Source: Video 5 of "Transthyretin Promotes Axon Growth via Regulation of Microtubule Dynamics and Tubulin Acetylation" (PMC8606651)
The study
The authors ask whether transthyretin (TTR), a plasma and cerebrospinal fluid protein, affects microtubule dynamics in peripheral axons of mice, comparing wild-type and TTR knockout (KO) animals, with and without sciatic nerve crush.

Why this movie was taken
It belongs to the ex vivo imaging of sciatic nerves from adult TTR KO mice carrying Thy1-EB3-YFP. EB3 binds growing microtubule plus ends, which can appear as moving spots (comets). The text cites Videos 5 and 6 together for TTR KO nerves; by file order this is probably the uninjured (contralateral) nerve, filmed in the axonal shaft, but the file has no caption and it could be the crushed nerve, 3 days after injury, distal to the crush. Single panel, spinning disk confocal, greyscale; contrast appears inverted, so darker means more EB3-YFP. Methods state recordings of 2 min, 60 frames (about 2 s apart), but this file has 75 frames, so its timing is uncertain. No clock or scale bar is visible in the frames supplied; axon orientation is not given.

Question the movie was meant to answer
How many EB3 comets are there in a TTR KO sciatic nerve axon, and how do they move?

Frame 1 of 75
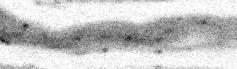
The system is a living axon in the sciatic nerve of an adult TTR KO mouse, its shaft filled with microtubules that give structural support and serve as tracks for transport. Growing microtubules carry a cap of recently added tubulin at their plus ends. EB3 binds there and exchanges rapidly with a soluble pool, so a growing end shows as a moving comet that fades when growth stops. In other work, axonal microtubules mostly point plus end away from the cell body, so comets run mainly anterograde; orientation is not given here. The experiment asks how many ends are growing without TTR, and how they move.

At this moment EB3-YFP fills the axoplasm as a diffuse, grainy background, probably mostly unbound protein or protein weakly bound along the lattice. Several compact accumulations stand out: one near the membrane in the close-up, a denser one at the opposite margin, and others along the core and edges. They are candidate plus ends, but static aggregates or EB3-YFP trapped at the periphery would look the same until they move. A paler patch inside the shaft holds less EB3-YFP, perhaps because an organelle excludes it or the axon leaves focus. The unlabelled surround probably includes myelin and non-expressing axons; fragments of other labelled fibres lie alongside. The shaft is continuous, but that does not settle whether the nerve was crushed.

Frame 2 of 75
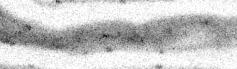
Several microtubules in this axon are probably growing, all in the same direction. The EB3-YFP spot near the membrane in the close-up, two at the opposite margin and one beside the paler patch have each advanced a short way along the shaft, toward the end holding that patch. The axon outline and the patch stayed almost in place, so drift of the whole nerve is a poor explanation. This favours plus ends adding tubulin over the static aggregates I left open, and matched directions fit microtubules of shared polarity. Whether that direction is anterograde remains unknown, and two frames cannot establish sustained runs.

The dense accumulation at the margin has become weaker and more spread out, and a core spot has lost its compact shape, while another core spot has sharpened. EB3 caps could be shrinking or forming there, but ends slipping through the focal plane, or noise, would look the same.

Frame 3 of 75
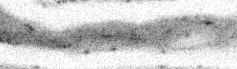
Several microtubules in this axon probably kept growing: their EB3-YFP spots advanced again in the same direction as before, which strengthens the plus-end reading. Along the margin away from the narrowing of the shaft, one spot made a clear step while the spot behind it moved much less and became more distinct. The spot beside the paler patch also advanced and looks more elongated, as a comet lengthened along its microtubule would. Spots in the neighbouring labelled fibres shifted the same way while this axon's outline and patch held still, so drift still explains little. Unequal steps suggest that each plus end adds tubulin at its own rate, though a single interval is noisy.

The compact core accumulation that sharpened last time barely advanced and spread into a weaker streak. Its cap may be losing EB3 as growth slows, but overlapping ends, defocus or a static cluster remain possible.

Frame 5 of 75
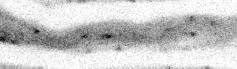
Growing ends keep advancing, and their EB3 caps change strength from one frame to the next. The elongated comet beside the paler patch first moved ahead and tightened into a dense spot, then hardly moved and lost most of its EB3-YFP. A pause in growth would do this, since the cap disperses once tubulin addition slows, but one weaker frame could equally be noise or a tilt out of focus, and does not show that the microtubule stopped.

Meanwhile, the comet near the narrowing condensed into a compact spot over two forward steps, and another at the patch's edge became denser as it advanced. A comet became distinct in the core and one behind the fading end near the membrane. These could be new or rescued growth, or ends entering focus. All these steps share the earlier direction, supporting uniform polarity.

The dense core accumulation has sharpened again with little net advance, so my suggestion that its cap was being lost looks wrong; a slow end or a static cluster now fits better.

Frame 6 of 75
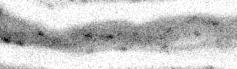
Plus-end growth continues along the axon in the same direction, but individual caps change strength as they go. The EB3-YFP comet at the narrowing and the two along the nearby margin all advanced, the leading marginal one taking roughly twice the step of the one behind it. Such unequal steps fit ends adding tubulin independently, rather than the whole shaft sliding.

The end near the membrane that had faded has regained EB3-YFP and moved forward, so that fading was more likely a brief pause or defocus than lasting shrinkage. Meanwhile, the comet at the patch's edge advanced but lost much of its signal, and the one following the membrane end also weakened. Their caps may be thinning as growth slows, or the ends may be leaving focus.

The dense core accumulation made a short forward step while the comet behind it took a longer one and narrowed the gap. This favours a slowly growing end over a static cluster, though the difference is small.

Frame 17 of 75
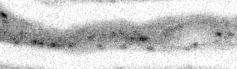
Microtubules in this axon now show sustained growth: individual EB3-YFP comets advance through many consecutive steps, all in the same direction. The dense core comet runs forward without a break in nearly equal steps, each about a tenth of the shaft's width, for more than one shaft width in all, so the static-cluster alternative falls away. It is densest about a third of the way through the interval and then separates into a stronger and a weaker comet, so that peak probably came from several ends bunched together. Comets beside and beneath the paler patch also advance, and none reverses, which strengthens the case for uniform polarity.

The comet trailing in the core advances until it meets a strip of raised EB3-YFP that stays in place in the middle of the shaft, and there it can no longer be told apart. Growth may have stopped, but overlap with the strip is enough to hide it.

A row of comets now marks the margin at and beyond the narrowing. At least some of these ends grew in along the margin from the upstream part of the shaft, so arrival accounts for part of the row without new nucleation on the spot. The patch varies in extent without a lasting change in brightness relative to the axon, as slight focus changes would produce.

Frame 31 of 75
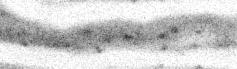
Microtubules keep growing along the same direction for long distances, and the comets redistribute because the ends themselves move on. The dense row of EB3-YFP comets has left the margin at the narrowing: its leading members grew onward and now lie along the margin and core in the middle of the shaft, about one and a half shaft widths further along. The row therefore dispersed largely through continued growth, with differing speeds spreading it out, rather than through its ends stopping.

The compact core comet now stands behind where the earlier dense one stood. It traces back to a faint comet already following in the core, so its cap, or the number of ends bunched there, has increased as it advanced, unless focus improved. The earlier dense comet runs on to the upstream rim of the paler patch and is lost there against a spot of EB3-YFP that hardly moves. Growth may have ended at the rim, but the overlap prevents a clear reading.

Another comet becomes clear beside the patch and advances steadily. Ends in the same stretch of shaft cover different distances per frame, which again argues against the axon sliding. No comet makes a clear sustained run backwards, so uniform polarity still fits.

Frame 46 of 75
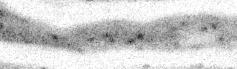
Microtubule growth stays active and keeps its direction, and several ends seen earlier are still growing, now further along the shaft. The core comet has run on to the region beneath the upstream edge of the paler patch, and a comet that stood upstream of the patch has grown along its rim to the far half, each covering about one and a half shaft widths. New EB3-YFP comets meanwhile occupy the narrowing and the upstream shaft; some entered from upstream, while others appear within the shaft, through nucleation, rescue or entry into focus. The axon thus holds many growing ends because long runs persist while others join.

In the core, a comet in the half of the shaft away from the upper membrane advances by short steps and ends as a dense spot. The comet near the upper membrane takes short forward steps, then drops out in the last interval. Loss of its cap would do this, but one missing frame could equally be a momentary dimming or defocus.

The long core streak is a strip of raised EB3-YFP that stays in place, perhaps where microtubules are densely bundled. Comets crossing it make it appear to break into spots. With this crowding I cannot assign every spot, and one apparent backward shift is more likely exchange between neighbouring comets than reversed growth.

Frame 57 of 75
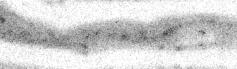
Microtubules go on growing in the same direction, and one now grows into the upper part of the paler patch rather than around it. An EB3-YFP comet becomes dense at the patch's rim, weakens, then continues forward and lies within the patch, with little progress in the last step. An organelle excluding all microtubules from this region now looks less likely; a structure occupying only part of the axon's depth, or a defocused zone, fits better.

The dense core comets did not simply vanish: they advanced together and reached the upstream rim of the patch. A spot of EB3-YFP stays fixed at that rim, so arriving ends are hard to separate from it. The comet near the upper membrane that dropped out regains signal and runs on, so its loss was a brief dimming. A compact comet upstream of the narrowing advances, then disperses, through growth stopping or defocus. One beneath the patch barely moves before stepping forward, as an end that pauses and resumes might.

Fewer moving comets can be followed by the end of this interval, roughly eight at a time instead of about thirteen. Growth may have become sparser, or the focal plane may have shifted. Midway, a small spot near the upper membrane before the patch steps back over about three frames and disappears. It could be a microtubule of opposite polarity, but so short and faint a run is not evidence of reversed growth.

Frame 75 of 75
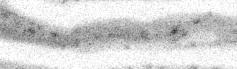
Microtubule growth persists to the end of the movie, still in the same direction. A comet from the middle of the core advances for almost two shaft widths and finishes as the dense EB3-YFP spot upstream of the paler patch, with unequal steps and a stall near the end. A fixed spot of EB3-YFP already lies at this rim, so the final density is probably the sum of that spot and the arriving end, not necessarily an enlarged cap. Several earlier ends also passed this place, so microtubules may converge there, while another comet advances unevenly along the rim.

A marginal comet just beyond the narrowing likewise runs steadily for about one and a half shaft widths before weakening. Near the narrowing, one comet makes several clear forward steps while the comet behind it moves less, and comets continue to enter from upstream along the upper membrane. A mid-core comet advances steadily and then disperses, as growth stopping or defocus would explain. One beyond the patch disappears close to where the imaged stretch ends, so it may simply have grown out of view.

With no sustained reversed run, TTR is evidently not required for microtubule growth or shared polarity in this axon. Any effect on comet number or speed needs wild-type comparison.

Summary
Microtubules in this TTR KO axon grow by adding tubulin at their plus ends. EB3-YFP binds these ends while they grow and leaves when growth stops, so each advancing comet reports one growing end, or several bunched together. From frames 1 to 6, marginal and core comets advance toward the end of the shaft holding the paler patch. By frame 17, single comets have made sustained, fairly even runs, and a row of them, partly grown in from upstream, lines the margin at the narrowing. By frame 31 that row has dispersed, largely because its ends grew on into the middle of the shaft. At frame 46, several ends from frame 31 are still growing further along while others have joined upstream. From frame 46 to 57 the core comets reach the patch's upstream rim and fewer moving comets can be followed. Growth continues in the same direction to frame 75. The comet pattern therefore changes mainly because ends grow forward over one to three shaft widths while new ones join. Dimming for a frame or two often looks like loss but is not. At the stated 2 s interval the movie lasts about 2.5 min, but that timing is uncertain.

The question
The movie answers this partly. Counting only spots that keep advancing over five frames, the shaft holds about 5 to 17 comets at once, about 11 on average: about 13 in frames 13 to 52 and about 8 around frames 53 to 62. Noise, crowding and a single focal plane make this an estimate. They typically advance about a tenth of the shaft's width per frame, some faster than others, with occasional pauses. No sustained backward run was found; one faint spot steps back for about three frames near frame 50. A clear backward comet in the same paper's Video 4 shows that such a run would be visible. The axon itself drifts slightly the same way, roughly thirty times more slowly than the comets. In other sensory neurons 94 to 98% of comets run anterograde (PMC5397401, PMC12876149), so the shared direction is probably anterograde, though orientation is not given. Without a scale bar or confirmed interval I cannot give absolute speed or density, and one axon without a wild-type comparison cannot show TTR's effect.

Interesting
First, comets follow one another along the same lanes, most clearly along the margin (frames 6 to 31). Plus ends may grow along a shared bundle, or be nucleated repeatedly upstream. I am confident of the pattern, not its cause. In cultured neurons augmin and γ-tubulin support axonal nucleation and augmin keeps plus ends pointing outward (PMC4947180), so depleting them, with superresolution tubulin imaging, could test this.

Second, two accumulations of EB3-YFP, a core strip and a spot at the patch's upstream rim, stay in place throughout while comets pass through them. They could be dense microtubule bundles binding EB3 weakly along their length, or static protein. Comets also pass along the patch's rim and one lies within it at frame 57, so a structure filling part of the axon's depth, or a defocused zone, fits the patch. Tubulin and organelle labels with z-stacks, or photobleaching of the fixed spots, would tell these apart.

Third, the kymograph across the upstream end seems to show dense spots only up to about frame 20, but its line covers only the lower part of the shaft, whose margin moves out from under it. Across the whole width, comets enter about as often in the second half (8 detected) as in the first (7), with more along the upper membrane late on. The supply of growing ends therefore does not visibly decline, although the numbers are small and the axon's signal falls by about a quarter, probably through bleaching. Longer, registered, low-light recordings would show whether arrivals shift between lanes.

